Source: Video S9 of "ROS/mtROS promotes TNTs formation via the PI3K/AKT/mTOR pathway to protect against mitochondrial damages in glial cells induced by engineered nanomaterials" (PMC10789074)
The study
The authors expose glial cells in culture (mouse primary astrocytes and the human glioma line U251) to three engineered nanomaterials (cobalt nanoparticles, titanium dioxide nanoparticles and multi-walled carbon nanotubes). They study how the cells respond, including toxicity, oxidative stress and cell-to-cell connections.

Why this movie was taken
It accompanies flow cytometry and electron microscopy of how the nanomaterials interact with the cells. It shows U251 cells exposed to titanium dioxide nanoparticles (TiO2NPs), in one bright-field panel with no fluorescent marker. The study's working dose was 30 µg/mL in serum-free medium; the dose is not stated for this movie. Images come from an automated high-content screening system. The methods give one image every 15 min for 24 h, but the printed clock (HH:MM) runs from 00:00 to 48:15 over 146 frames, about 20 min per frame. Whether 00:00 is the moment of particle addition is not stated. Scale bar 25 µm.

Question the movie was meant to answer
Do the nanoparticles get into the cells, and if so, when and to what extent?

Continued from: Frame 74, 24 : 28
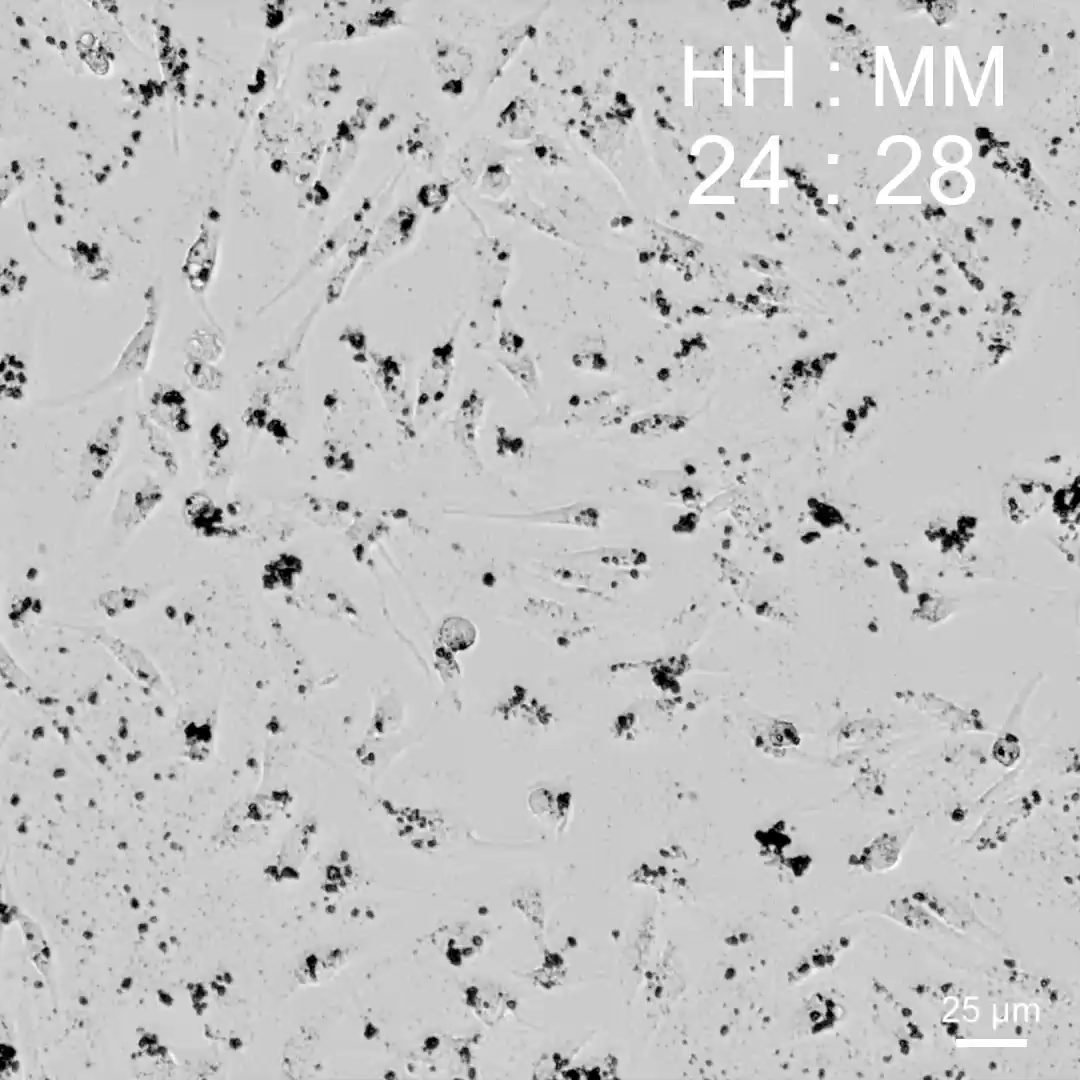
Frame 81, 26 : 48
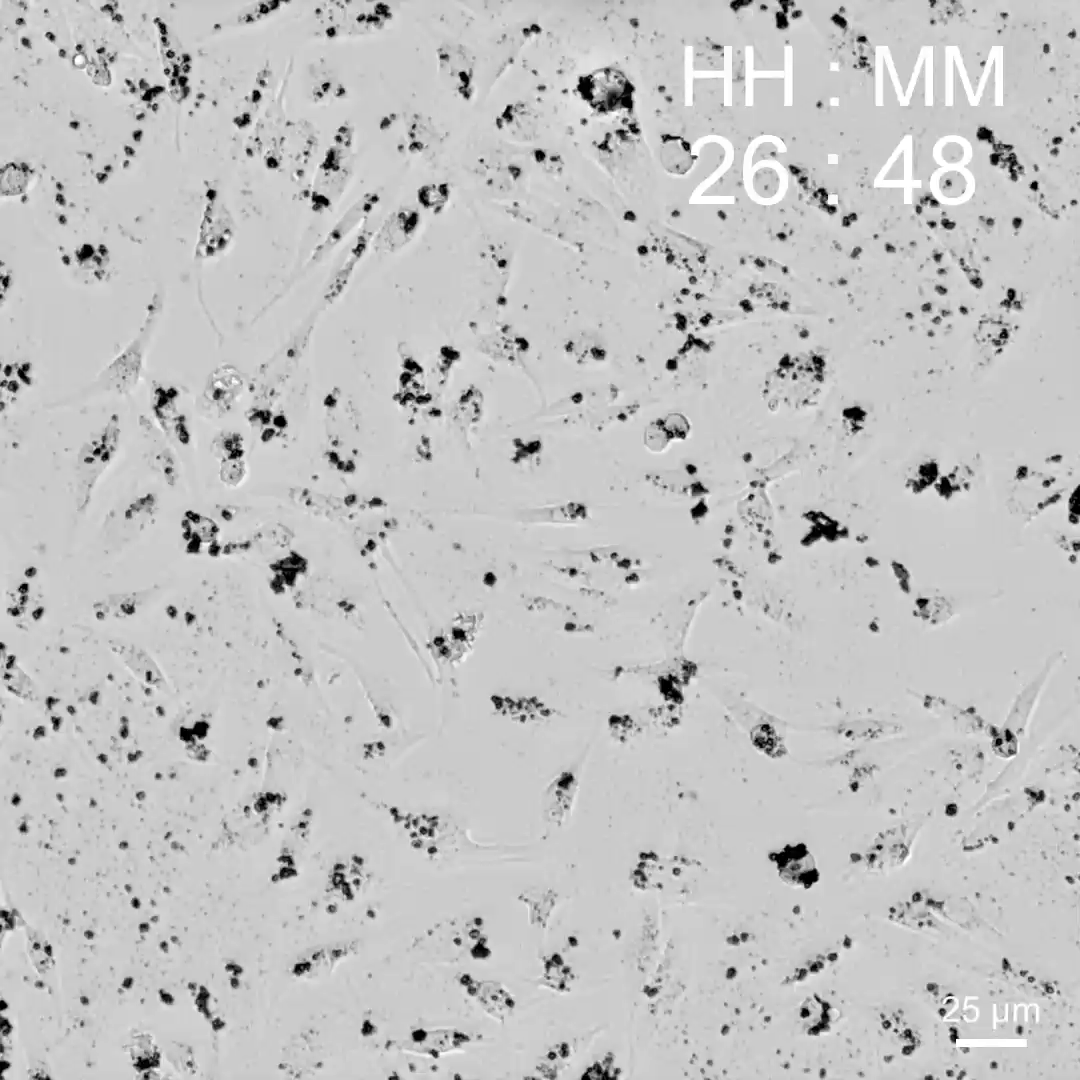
The U251 cells keep cycling between rounded and spread forms while holding titanium dioxide, and three more enter cytokinesis. Right of centre, a cell is round from 25:08 and two-lobed by 26:28, its coarse grains at the junction and in one lobe. In the left half, another rounds by 25:28 and is pinched by 26:28, with its clump at the waist and a blebbed lobe beside it. The sphere near the centre stays round for over 2 h, then elongates by 26:48 with bright blebs at its edges. The repeated gathering of coarse grains at the waist fits aggregates carried by the cortex on the outside. Below the centre, the cell that had pinched apart closes and flattens as one body with grains across it, so its furrow probably regressed.

By 26:28 a large, heavily loaded sphere appears near the top, where none was visible before, then shifts roughly 20 µm by 26:48 with a bright halo. That fits a detached cell drifting in above the others better than crawling. Death or mitotic loosening could have freed it.

In the lower right, the dense mass opens around a pale, rounded cell body by 26:48, leaving large aggregates at the rim, probably still on the surface.

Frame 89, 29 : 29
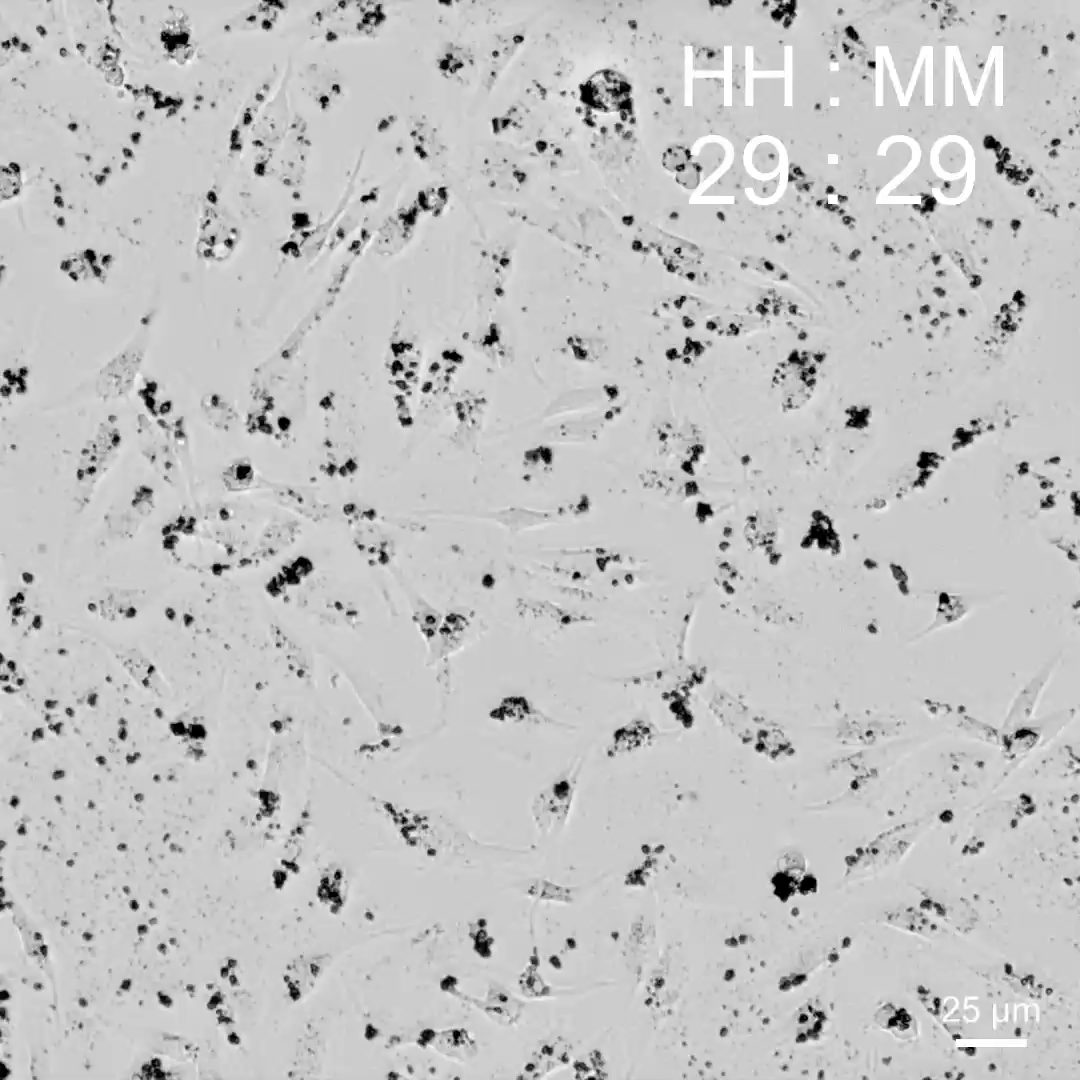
The U251 cells keep reshaping around titanium dioxide, and the dense lower-right load now looks more clearly external. Its aggregates slide off the sides of the rounded cell and collect at one edge, leaving a smooth, pale body by 27:49–28:29. By 29:29 that body is smaller, with the coarse load bunched below it. Cortical contraction could cap surface-bound clumps like this; the body may be blebbing, dividing or dying.

The furrowed cells flatten. Near the centre, the blebbing sphere is two-lobed at 27:08–27:49, with grains over one lobe, then spreads against a neighbour with no clear second daughter. The left-half pair closes into one small loaded body by 27:49. The pair right of centre also looks single at 27:49–28:29, but as it flattens its grains lie in two groups, with a paler gap opening by 29:29, so daughters may be separating there. Two small round cells farther right also flatten, grains retained, which fits uptake without excluding surface adhesion. The right-hand clump strings out along one axis, probably as its cell elongates.

The loaded sphere near the top has barely moved since 26:48, so it has probably landed on the cells below and stuck.

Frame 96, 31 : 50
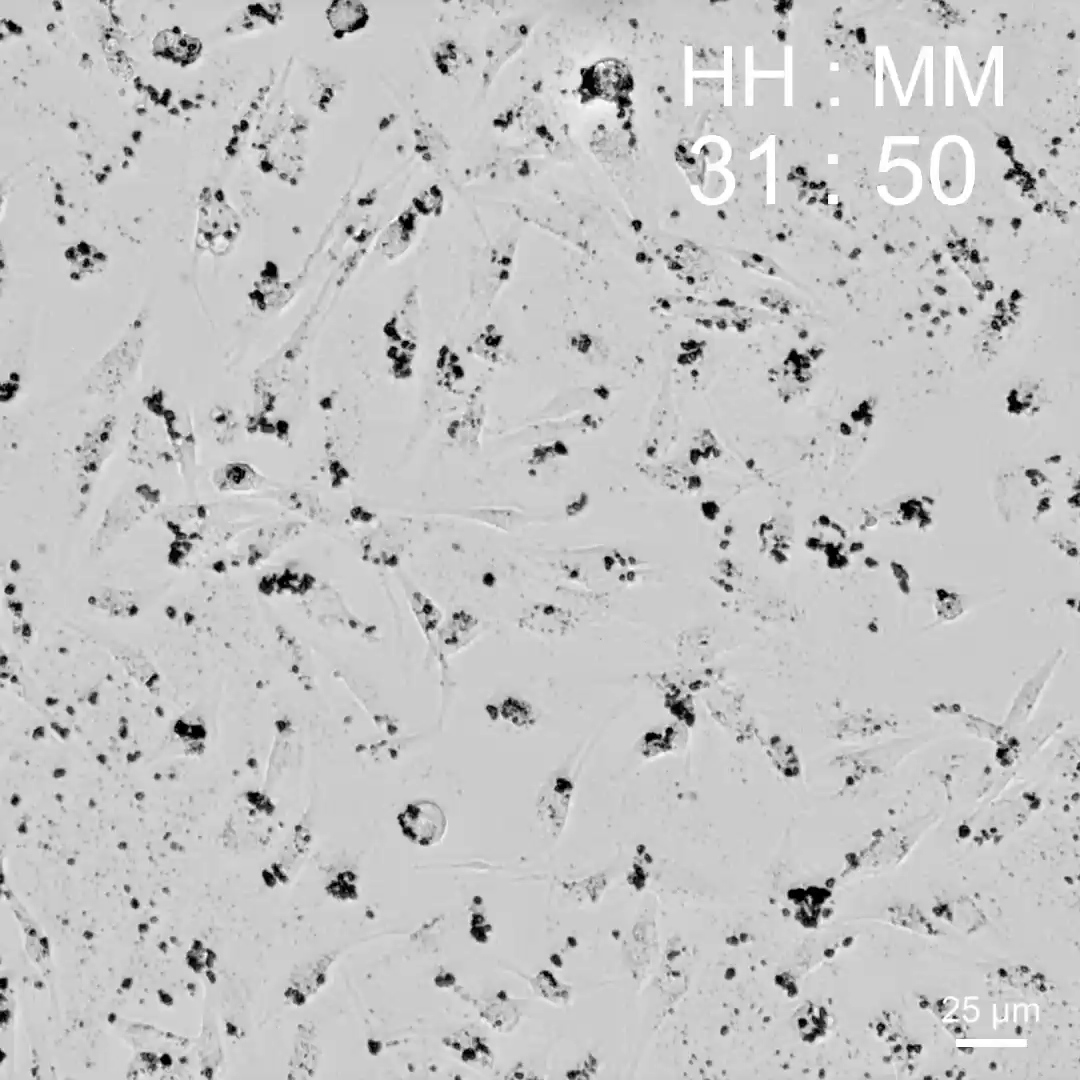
The U251 cells keep rounding up and re-spreading with their titanium dioxide, and one more division resolves. Right of centre, the two grain groups draw about 17 µm apart by 30:09; the left body lengthens into a spindle with few grains and the right one keeps the large clump. That is a completed division with an unequal share.

Below and right of centre, an elongated cell becomes a sphere by 30:09, then forms two similar lobes by 30:50 with coarse grains packed across the junction. Equal lobes favour cytokinesis over a bleb. It is flattening by 31:50, but two separate daughters are not clear, and grains at the junction are probably lodged in the furrow.

Left of and below centre, a spread cell withdraws its long processes within about 20 min. It stays a smooth sphere, grains bunched on one side, for at least 1 h 40 min, so mitotic arrest or a slow mitosis is possible. At lower right, the pale body flattens from 30:50 into a thin, spread cell beside its coarse load and extends a process by 31:50, so it was alive.

The strung-out right-hand clump separates into two groups moving apart, probably carried by different cells. The compact one beside it also loosens.

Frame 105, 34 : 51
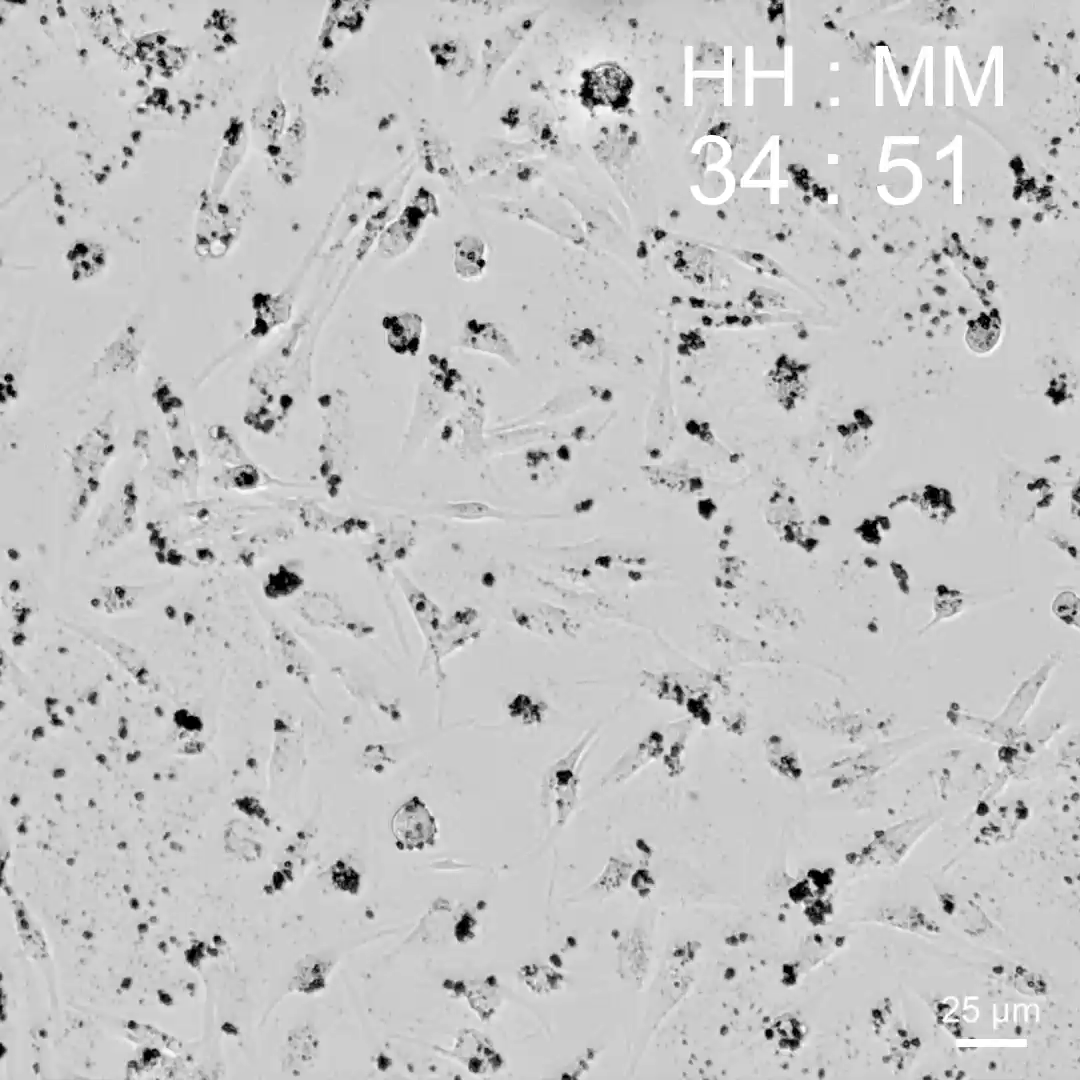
A furrowed U251 cell resolves into two daughters, while several others round up with their titanium dioxide. Below and right of centre, the two-lobed cell's grains part from 32:30, and by 34:51 two tapering cells splay from that point, each with a share. In the upper left half, an elongated loaded cell is round by 32:30 and stays so. A smaller sphere appears near it at 33:51, and by 34:51 another at the upper right has drawn its coarse grains into a cap. Its remaining surface is pale with fine specks, so the large load is probably external. Mitotic entry or loss of adhesion could explain the rounding.

The sphere left of and below centre has stayed round for over 4 h without splitting, its grains now spread around the rim. That favours mitotic arrest or injury over normal division. The loaded sphere near the top, round and nearly stationary for about 8 h, may be arrested or dead.

Right of centre, a clump compacts and shifts about 15 µm between 32:50 and 33:30, leaving some grains with the cell beside it. Motility and load-sharing therefore persist.

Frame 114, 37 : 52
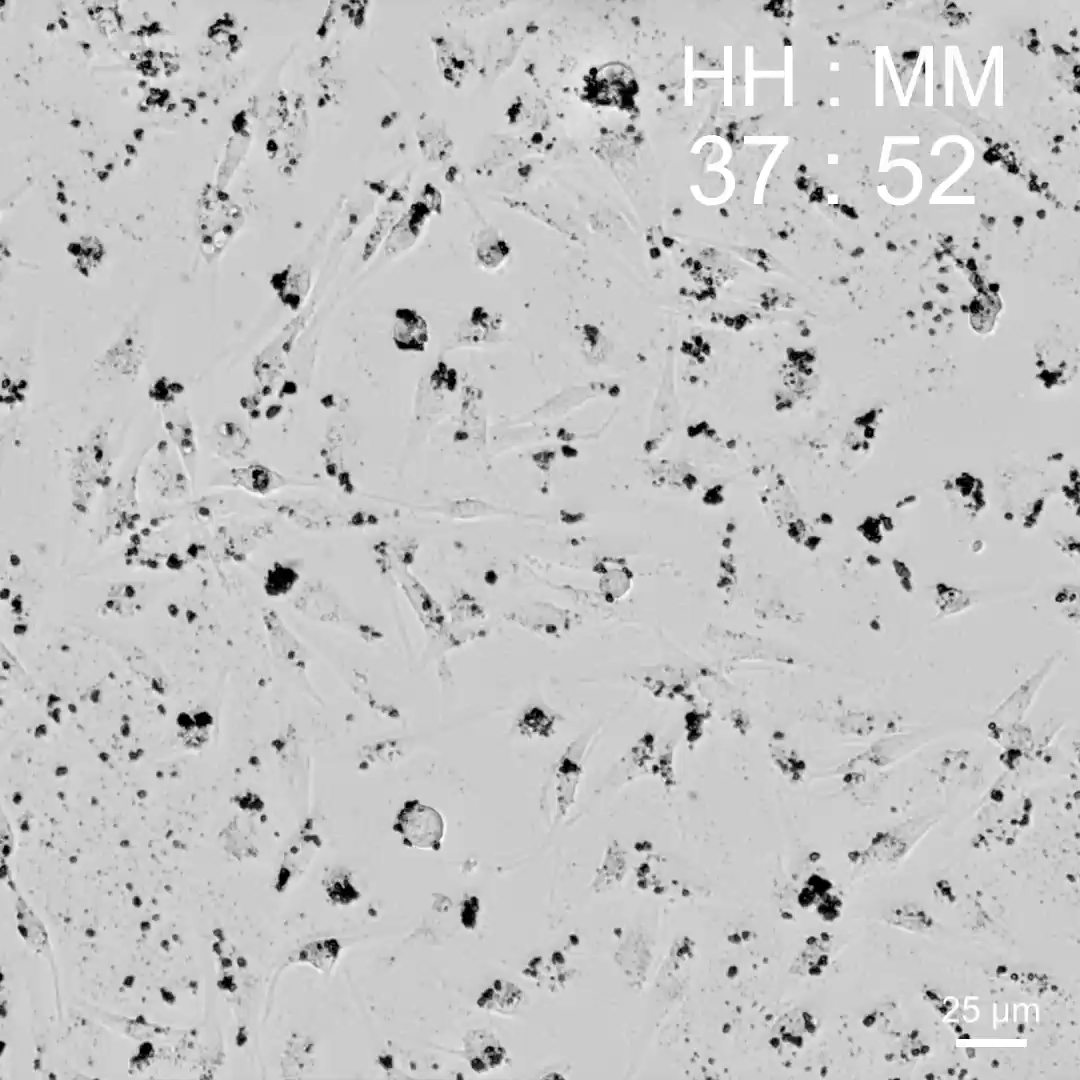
The upper-right U251 cell now goes from sphere to two lobes at 36:11, so its rounding was probably an attempted mitosis. By 37:52 it is a lobed, flattening body with its coarse titanium dioxide still where it meets a neighbour. Two daughters are not clear, so furrow regression, overlapping daughters or a retracted bleb all remain possible.

The sphere left of and below centre has stayed round for over 7 h, and its rim grains have gathered into a cap on one side, exposing a smooth, pale body. The long-round cell near the top likewise shows a pale dome beside its bunched load. Such rearrangement points to much coarse material being held on the surface, though finer particles could be inside. Both cells look arrested or injured.

A spread cell at the centre rounds by 37:32, while the one at the right edge flattens. Right of centre, a small refractile body that had lain beside a loaded clump for hours comes into the open at 35:31 and swings about 20 µm out from it by 37:32. It may be a shed bleb or cell fragment. In the upper right, another clump strings out, probably along an elongating cell.

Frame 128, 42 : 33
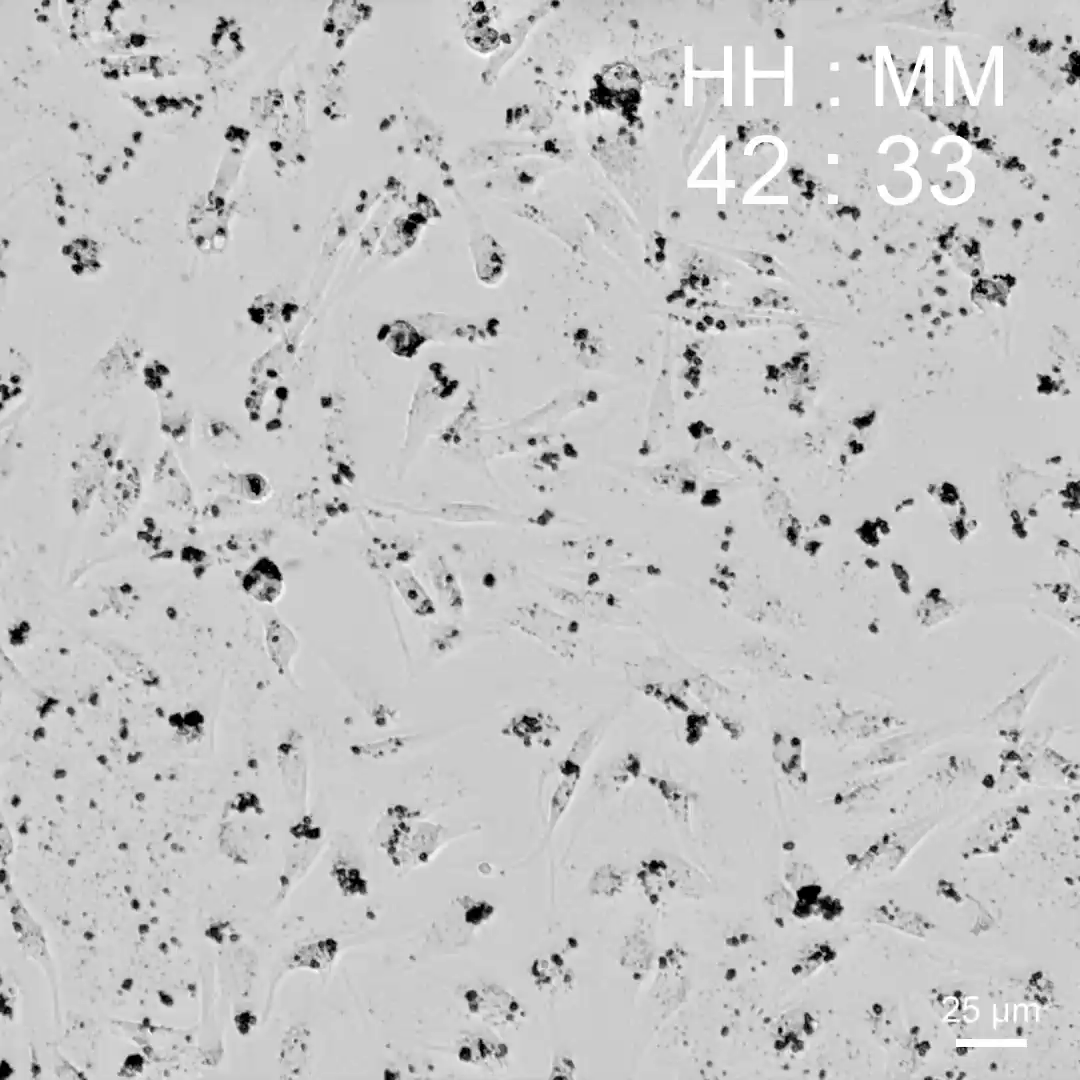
The lower-left-of-centre U251 cell that I called arrested or injured divides after all, so that reading was too pessimistic. After roughly 9 h as a sphere it pinches by 39:12 into two blebbed lobes, which are two smooth spheres at 39:52, one with most of the coarse titanium dioxide and one pale. A furrow means it left mitosis through cytokinesis, not by slipping back to interphase. By 42:33 it lies flat with a tapering process, and two separate daughters are not clear.

The centre sphere divides faster. Within 40 min of rounding it is pinched at 38:12 with grains in the waist, and from 38:52 two bodies flatten apart, one drawing out with a single clump.

Left of centre, another cell withdraws into a smooth sphere beside its clump by about 39:32–39:52, and the clump then spreads over it by 41:53, as a contracting cortex could do with surface-held aggregates. Just above, a spindle cell rounds up from about 40:53 with its dark load within its outline, the better candidate for uptake.

The loaded sphere near the top remains round after about 16 h, so it is probably arrested or dead. Many grains at the lower left stay uncollected, so collection remains uneven.

